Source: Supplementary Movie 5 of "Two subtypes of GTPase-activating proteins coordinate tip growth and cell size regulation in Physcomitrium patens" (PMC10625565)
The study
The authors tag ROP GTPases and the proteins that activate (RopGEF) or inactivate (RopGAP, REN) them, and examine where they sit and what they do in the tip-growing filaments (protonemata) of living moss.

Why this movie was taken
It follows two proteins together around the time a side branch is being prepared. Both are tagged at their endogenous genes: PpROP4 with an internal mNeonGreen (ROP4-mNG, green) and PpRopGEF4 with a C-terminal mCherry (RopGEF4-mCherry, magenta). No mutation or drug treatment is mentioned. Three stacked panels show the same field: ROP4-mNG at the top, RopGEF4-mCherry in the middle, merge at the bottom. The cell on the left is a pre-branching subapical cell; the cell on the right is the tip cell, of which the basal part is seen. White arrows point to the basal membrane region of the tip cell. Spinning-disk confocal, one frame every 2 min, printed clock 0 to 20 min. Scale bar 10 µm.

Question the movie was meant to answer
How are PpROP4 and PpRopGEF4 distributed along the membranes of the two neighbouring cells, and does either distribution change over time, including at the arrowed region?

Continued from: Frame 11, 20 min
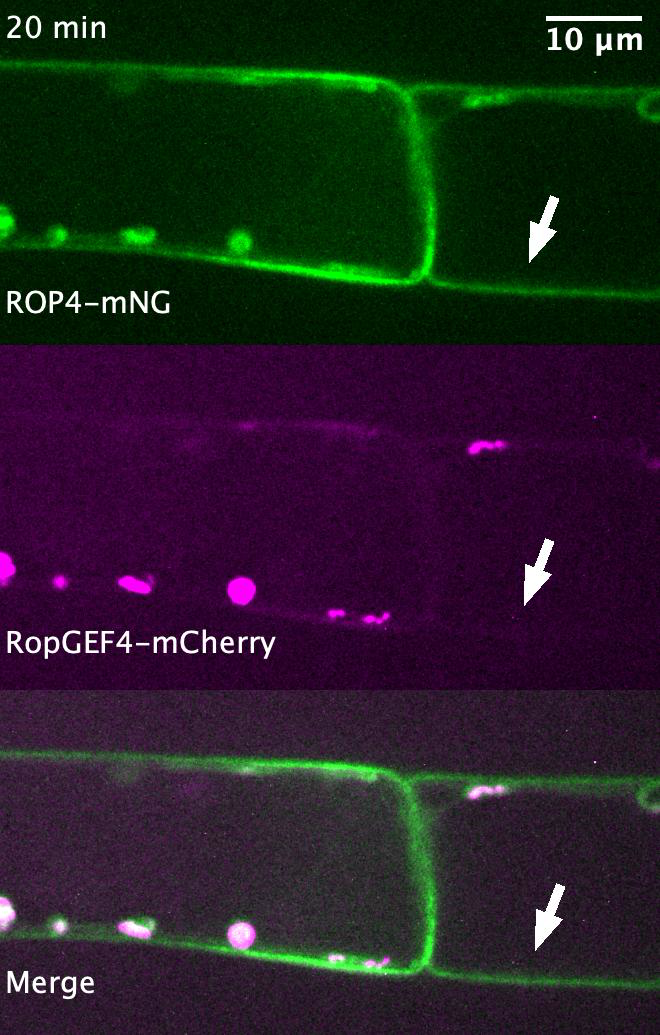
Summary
ROP GTPases mark membrane sites for polarised growth. RopGEFs activate them, GAPs and REN inactivate them, and a domain lasts while recruitment outpaces loss. Here, two neighbouring cells behave differently. From 0 to 20 min the subapical cell holds ROP4 along its apical flanks and cross wall, with faint RopGEF4 on the same flanks. Plastids move beneath this domain without dragging it, and no bulge forms.

The tip cell begins with weak, even basal ROP4. On one flank, ROP4 rises first beside the cross wall (6 min), then spreads toward the tip with a RopGEF4 line beneath it (8–10 min) and is strongest and longest at 12 min. At 14 min the far margin has stopped and the cross-wall side is being lost. RopGEF4 is almost gone by 16 min while ROP4 lingers, and both are near baseline by 18–20 min. The domain therefore assembled, spread and dissolved without outgrowth. GEF-supported maintenance fits this sequence, but neither ROP4 activity nor causation was measured.

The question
In the subapical cell, ROP4 and RopGEF4 share the apical flanks throughout, with ROP4 also strong and RopGEF4 only a trace at the cross wall. At the arrowed flank of the tip cell, both change: ROP4 is low at 0 min, strongest at 12 min, under a third of its peak gain at 16 min and low again at 20 min. RopGEF4 is indistinct at 0 min, a faint line at 10–12 min and nearly gone at 16 min.

The movie answers clearly for ROP4, whose gain is one-sided and reversible. RopGEF4 is weak but also rises and falls well beyond background variation. The cross wall stays unresolved, because the two cells' membranes cannot be separated. The opposite flank is steady throughout, so focus drift is an unlikely cause. Only one filament is shown here, but the paper's companion movie of RopGAP1 and RopGEF4 shows a similar transient at another tip cell's base, lasting about an hour.

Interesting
First, the domain starts at the corner with the cross wall, spreads toward the tip, and is lost in the same order (6–16 min). I have moderate confidence in that order. It could be a wave of recruitment followed by removal, or lateral movement in the membrane. Faster z-stacks with kymographs, plus photoconversion of tagged ROP4, would separate these.

Second, the two proteins rise together but RopGEF4 falls first: at 14 min it keeps about 40% of its peak gain against about 80% for ROP4. Confidence is moderate, given the weak mCherry signal. In the companion movie, RopGEF4 peaks near 22–24 min and RopGAP1 only near 52–56 min, as RopGEF4 is falling, so a late-arriving inactivator may help end such domains; that is another cell and a longer event. How ROP4 leaves is open, since moss lacking RopGAPs and REN has less, not more, membrane ROP4 [PMC10813580]. Imaging ROP4, RopGEF4 and RopGAP1 together, an active-ROP sensor and rapid RopGEF4 depletion would test this.

Third, the cross wall is rich in ROP4 but poor in RopGEF4, unlike the subapical flanks. Another GEF may act there, or ROP4 may be retained without much activation, although two adjoining membranes inflate the ROP4 signal. The mismatch is fairly clear, its cause unknown. Mosaic labelling of one cell, imaging of other RopGEFs and plasmolysis could distinguish these.

